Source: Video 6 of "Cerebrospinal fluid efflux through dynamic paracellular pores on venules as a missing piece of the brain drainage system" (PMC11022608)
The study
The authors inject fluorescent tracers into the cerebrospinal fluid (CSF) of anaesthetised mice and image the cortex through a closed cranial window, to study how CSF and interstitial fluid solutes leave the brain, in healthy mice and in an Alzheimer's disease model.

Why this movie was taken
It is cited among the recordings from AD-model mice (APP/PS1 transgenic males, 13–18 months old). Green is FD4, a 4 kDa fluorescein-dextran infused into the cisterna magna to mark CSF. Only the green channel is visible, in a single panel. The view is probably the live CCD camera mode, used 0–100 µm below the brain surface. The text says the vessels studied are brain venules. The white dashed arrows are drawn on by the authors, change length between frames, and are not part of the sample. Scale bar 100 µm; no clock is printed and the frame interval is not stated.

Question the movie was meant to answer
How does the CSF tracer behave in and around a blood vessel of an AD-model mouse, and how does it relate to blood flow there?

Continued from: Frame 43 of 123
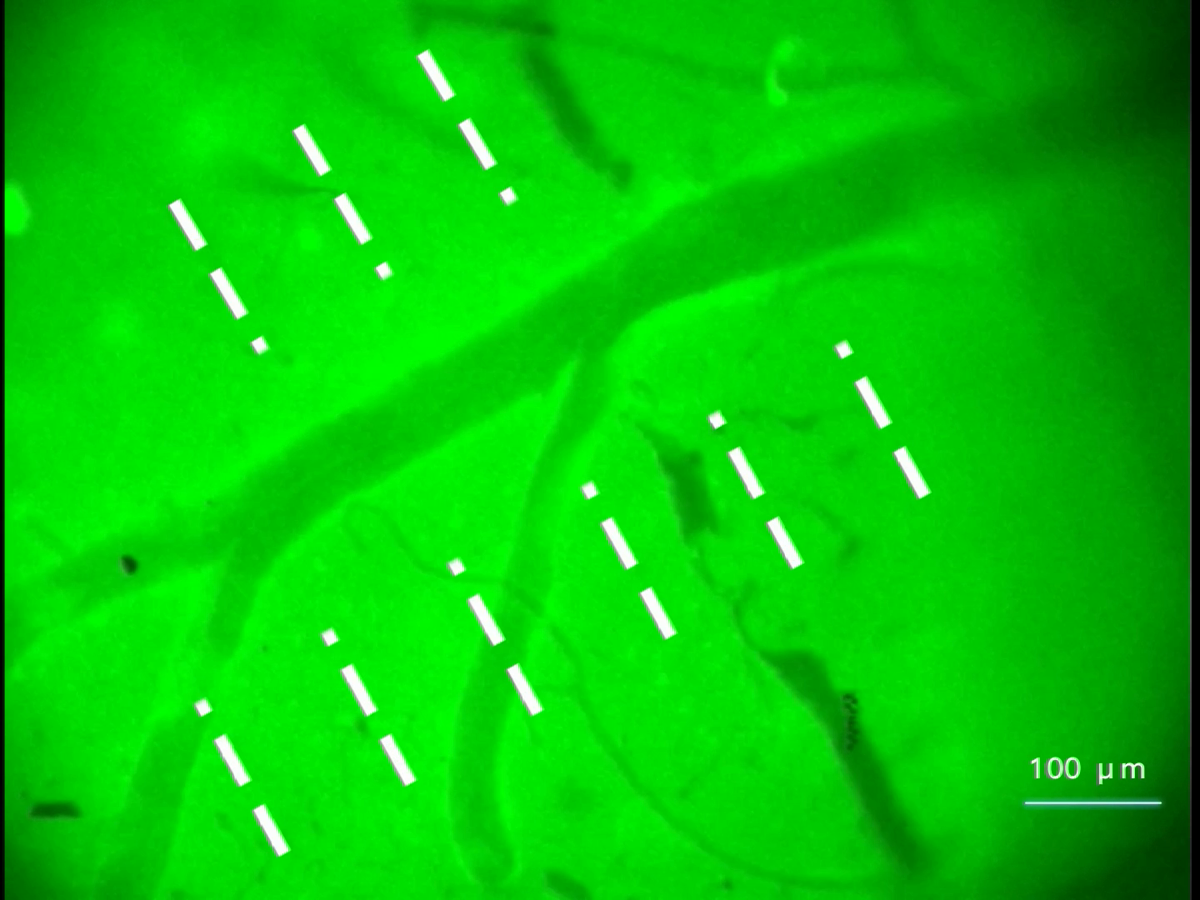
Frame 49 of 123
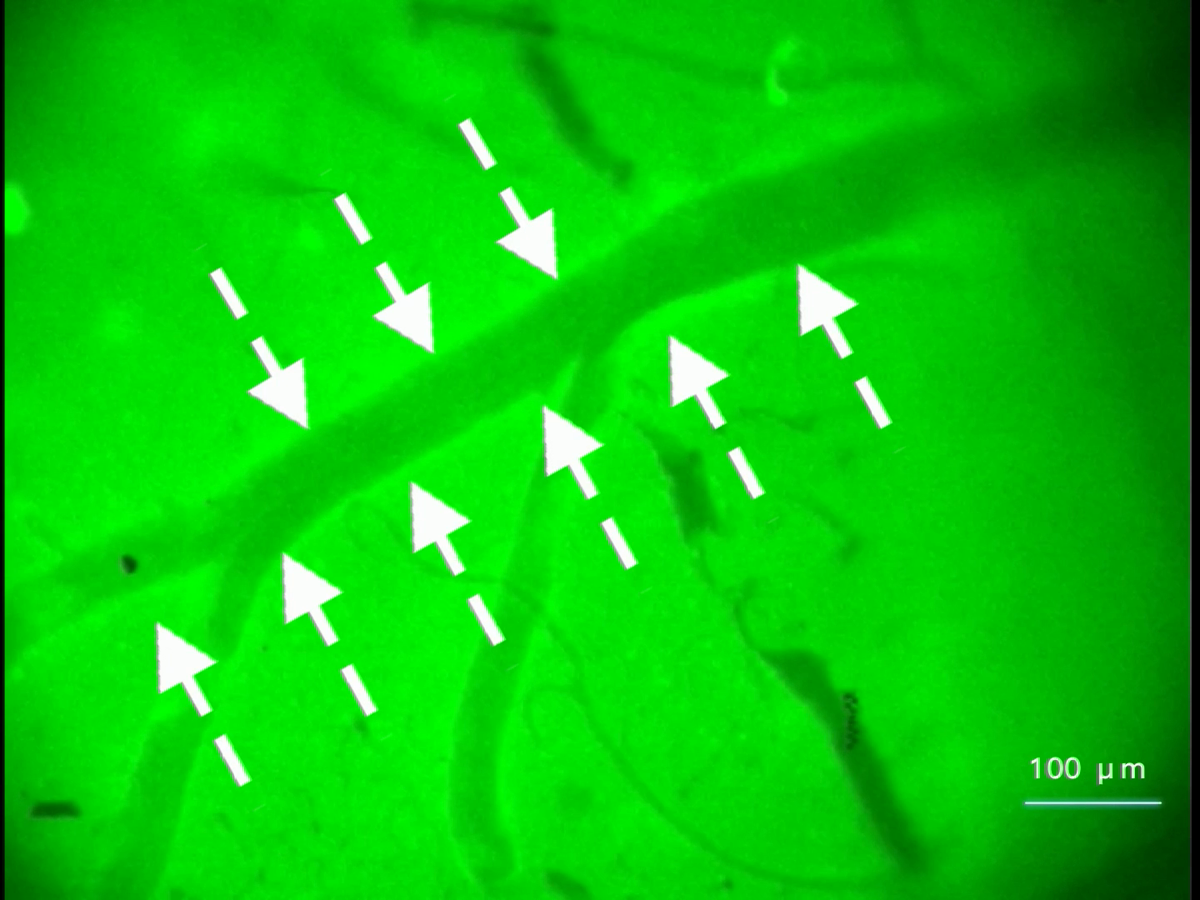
The venule and its CSF surroundings did not visibly change. FD4 stays brighter outside the vessels than in their blood, the trunk and branches hold their calibre, and no tracer stream moves in the lumen. Only the authors' arrows reach the wall and begin to shorten from their tissue ends, repeating the earlier cycle.

A tracer-rich margin lines both walls of the trunk, a few per cent brighter than the tissue farther out, and is strongest beside the junction, where it reaches about 10–15%. Fluid in a perivascular or pial space along the whole vessel, widest where the branch lifts the surrounding membranes, would give this pattern. In other mouse work, tracer filled the perivascular space of only some pial veins, mainly those near arteries (PMC11291892), so a labelled venule is plausible but not the rule. Out-of-focus light bending round a curved vessel could add to the edge. The margin marks where tracer is, not the direction it travels; inflow from both sides would not need to look different.

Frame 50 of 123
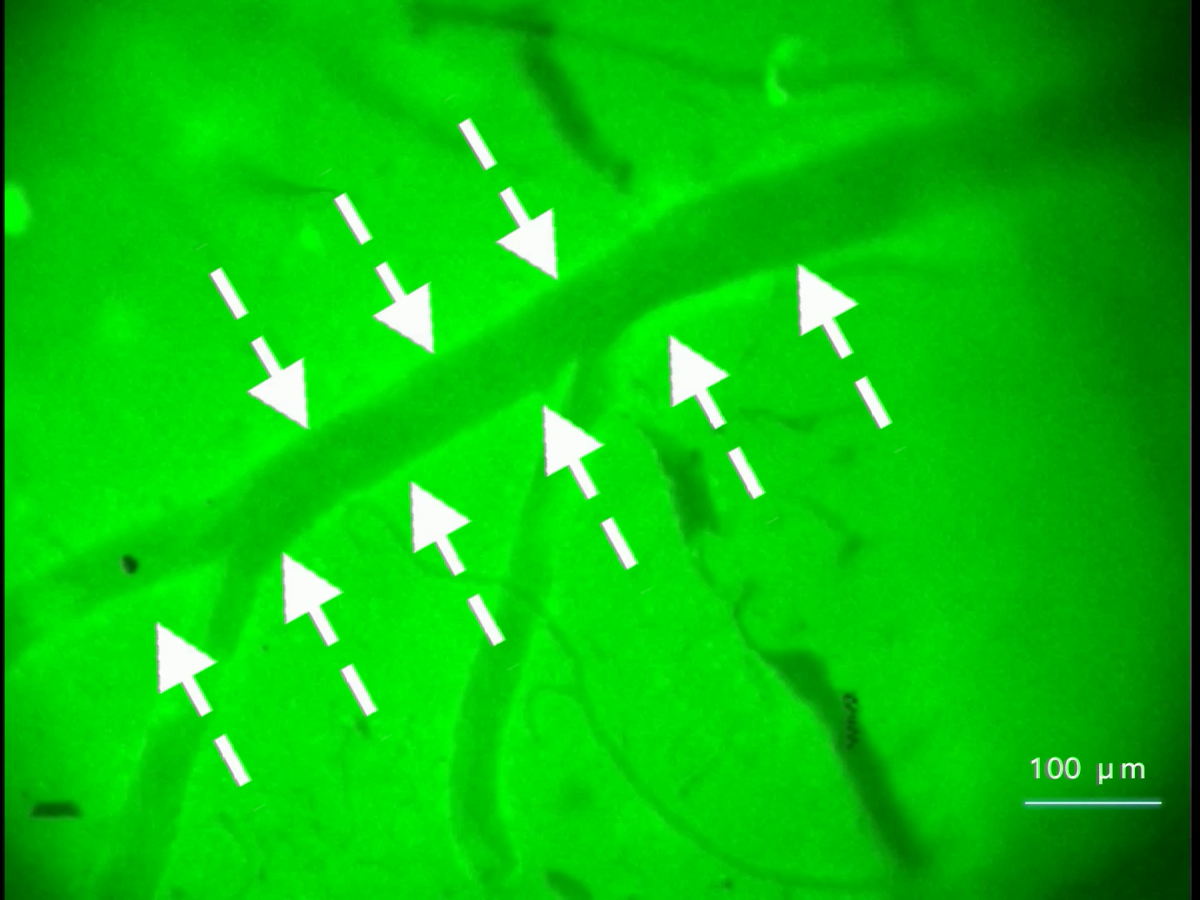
The venule and its CSF surroundings did not visibly change over this single frame step. FD4 keeps the same contrast between tissue and blood, and the trunk, both branches and the thin crossing thread hold their width. The slight dimming is shared by vessel and tissue alike, so it is flicker rather than tracer gained or lost.

So short a step says little about slow transport through tissue, but it sharpens what to expect inside the vessel. In other mouse studies, blood in cortical venules moves at about 2 mm per second (PMC10362155). Flow that fast could carry a packet of tracer across this field in well under a second, perhaps between frames. Continuous local entry should instead appear as a standing bright layer downstream of its source. The pale layer along the wall opposite the branch stands still in this way, but it fades rather than grows downstream and begins only at the junction. Converging branch streams or overlying tracer explain it at least as well as uptake. The lack of moving packets says little either way.

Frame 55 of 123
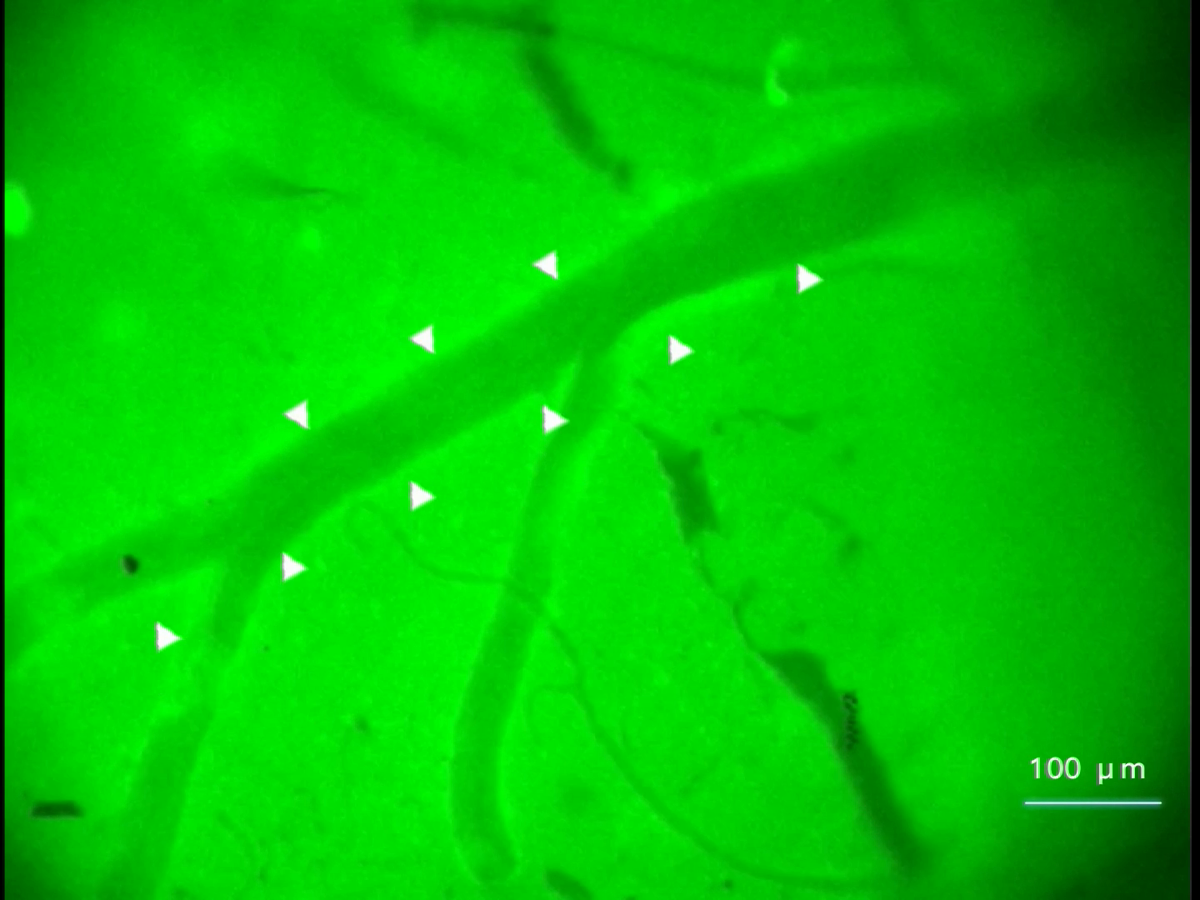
The venule and its CSF surroundings did not visibly change. FD4 stays brighter outside the vessels than in their blood, and the bright perivascular margin keeps its width around the junction as the authors' arrows shrink away. No tracer front or stream accompanies them.

The steady wall bears on what could drive transport here. In other mouse studies, smooth muscle gives pial arterioles a pulse and slow changes in calibre, which help move CSF along their perivascular spaces, while venules have sparser contractile cells and move much less. Neither the trunk nor its branches visibly widen or narrow, which fits the paper's venule label, though anaesthesia, an unknown frame interval and this resolution could hide small arteriolar movements. If FD4 does approach this vessel, diffusion or slow bulk flow is therefore more likely than visible pumping by its own wall. The frames do not show whether any FD4 then crosses the endothelium.

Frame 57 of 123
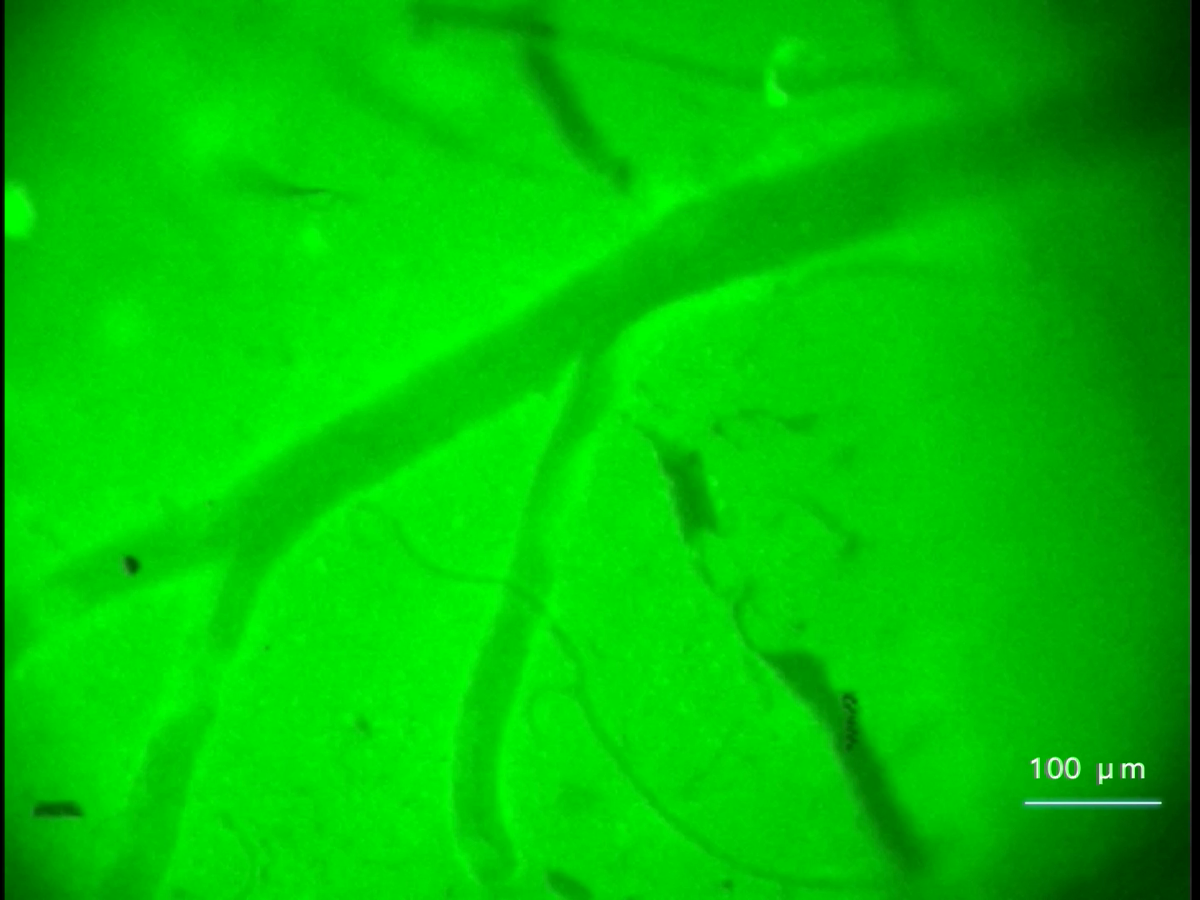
The venule and its CSF surroundings did not visibly change. FD4 stays brighter outside the vessels than in their blood, and the trunk and branches hold their calibre. The contrast is the same once the authors' arrowheads vanish, so the annotation did not hide any tracer entering at the wall.

With the wall clear, FD4 still lines the branch side of the junction and the narrow recess between branch and trunk. The branch's dark core looks slightly crisper in the last step. A real constriction should not also sharpen other edges, so this is more likely a focus or video-coding change than contraction of the vessel wall.

The last bare arrowheads turn away from the trunk only after their shafts are gone, so the proposed direction is still inward. The tracer itself shows no net direction, and a steady balance of supply and removal or simple retention would look alike here.

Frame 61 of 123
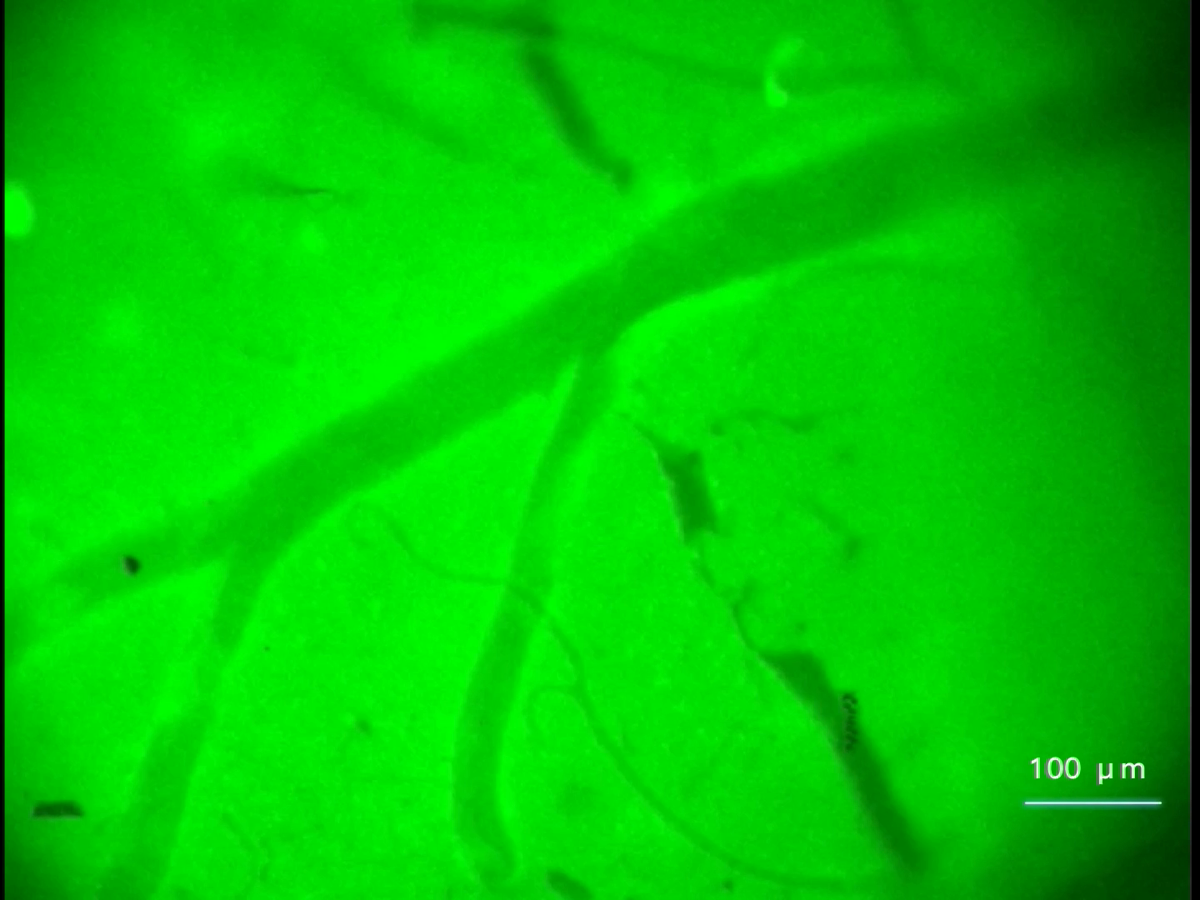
The venule and its CSF surroundings did not lastingly change. FD4 stays brighter outside the vessels than in their blood, and no tracer front or moving stream appears while the wall is free of arrows.

The branch farther from the main junction gives a useful local test. Its dark blood column fades over roughly 50 µm and then resumes on both sides, with only a faint dark thread bridging the gap, present in every frame. The gap does not drift. Blood streaming through at full width should darken it, so either the vessel narrows or dips beneath FD4-bearing tissue there, or a still stretch of its lumen holds few red cells and enough tracer to match the tissue.

In another recording of the same field, the gap sits at the same place and the branch keeps its outline across it at nearly full width, which favours a cell-poor stretch of lumen over a narrowing. How tracer-bearing fluid would have come to lie there, through the wall or by other means, is not seen.

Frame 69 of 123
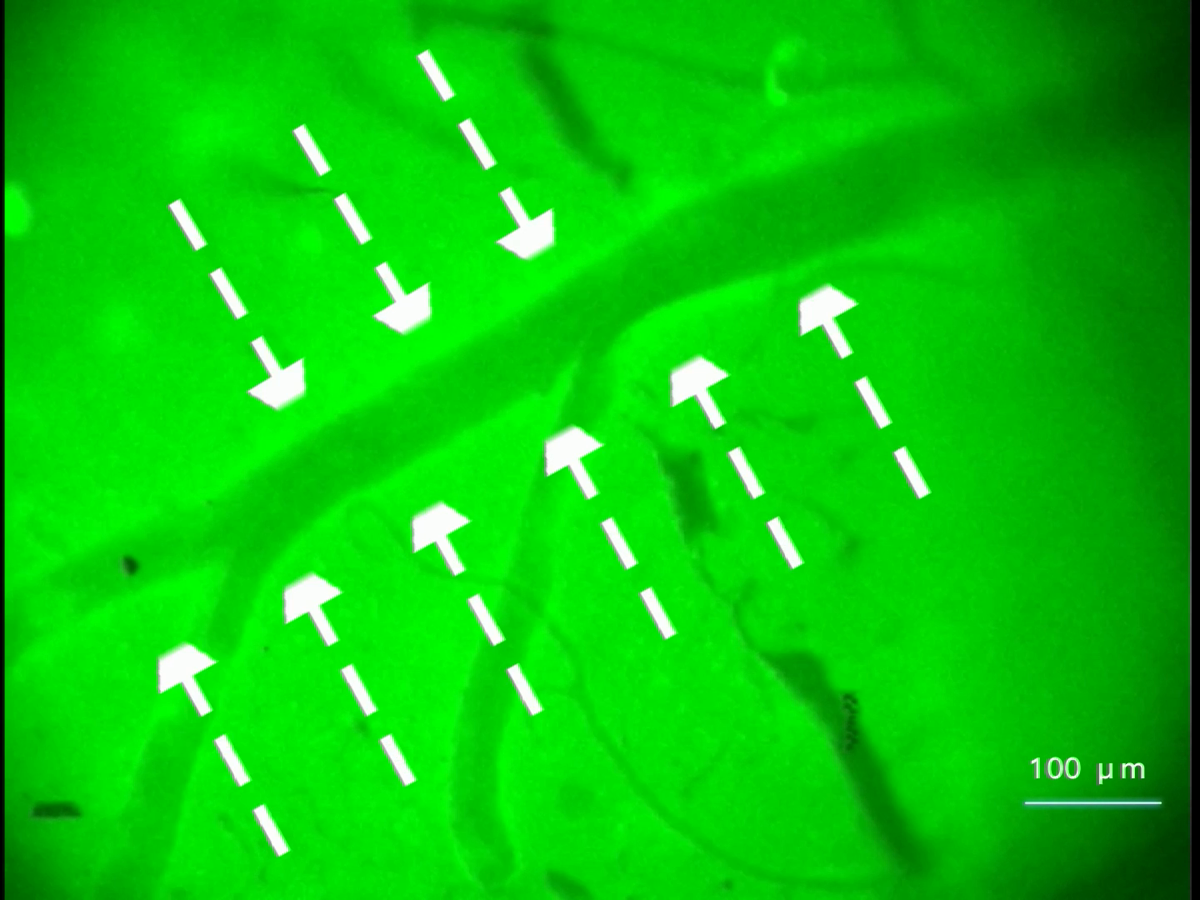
The venule and its CSF surroundings did not visibly change. FD4 stays brighter outside the vessels than in their blood, the trunk and branches keep their calibre, and no tracer front reaches the wall. Only the arrows grow, and their heads taper toward the trunk from both sides, as before.

The brightest part of the margin runs along the trunk wall from the junction for about 100 µm and ends where a thin dark vessel begins to run alongside the trunk; only its faint tail lies between the two. CSF probably pools in a recess of pial space on the downstream side of the junction. Anatomy alone may not fix it: in another recording of the same field, with these vessels in the same places but a slightly different focus, the band is much weaker. Its tracer may therefore fill and empty over longer times, or its brightness may depend on focal depth. Within this movie it stays steady, which fits FD4 held there or replaced as fast as it leaves, and does not show it entering the blood.

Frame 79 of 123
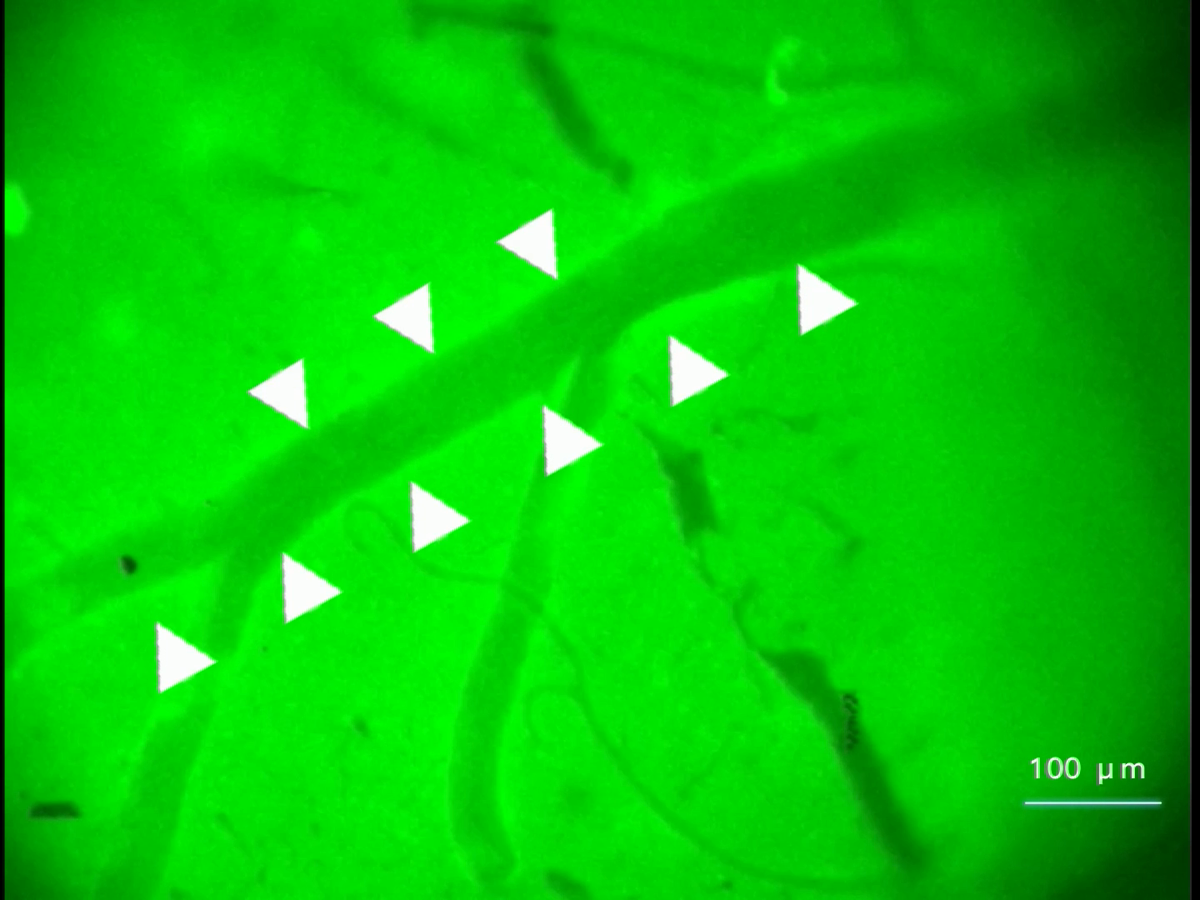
The venule and its CSF surroundings did not visibly change. FD4 stays brighter outside the vessels than in their blood, the trunk and branches hold their calibre, and the wedge of tracer beside the junction neither fills nor drains. The arrows reach the wall and shorten to bare heads, which seem to point elsewhere only because their shafts are gone; the authors' proposed direction is still toward the venule.

With the shafts gone, the fine dark thread crossing the middle branch can be followed better. It makes a tight hairpin near the trunk, and a second small loop lies close to its path beyond the branch. Capillaries can become tortuous in aged and amyloid-bearing brains, but this thread has a nearly even width and no clear branches, so a fibre above the cortex remains possible. In another recording of the field focused slightly differently, it loses contrast together with the dark specks, while cortical capillaries sharpen, which suggests that it lies more superficially than they do. Its contrast is weak evidence about the blood–brain barrier or tracer clearance.

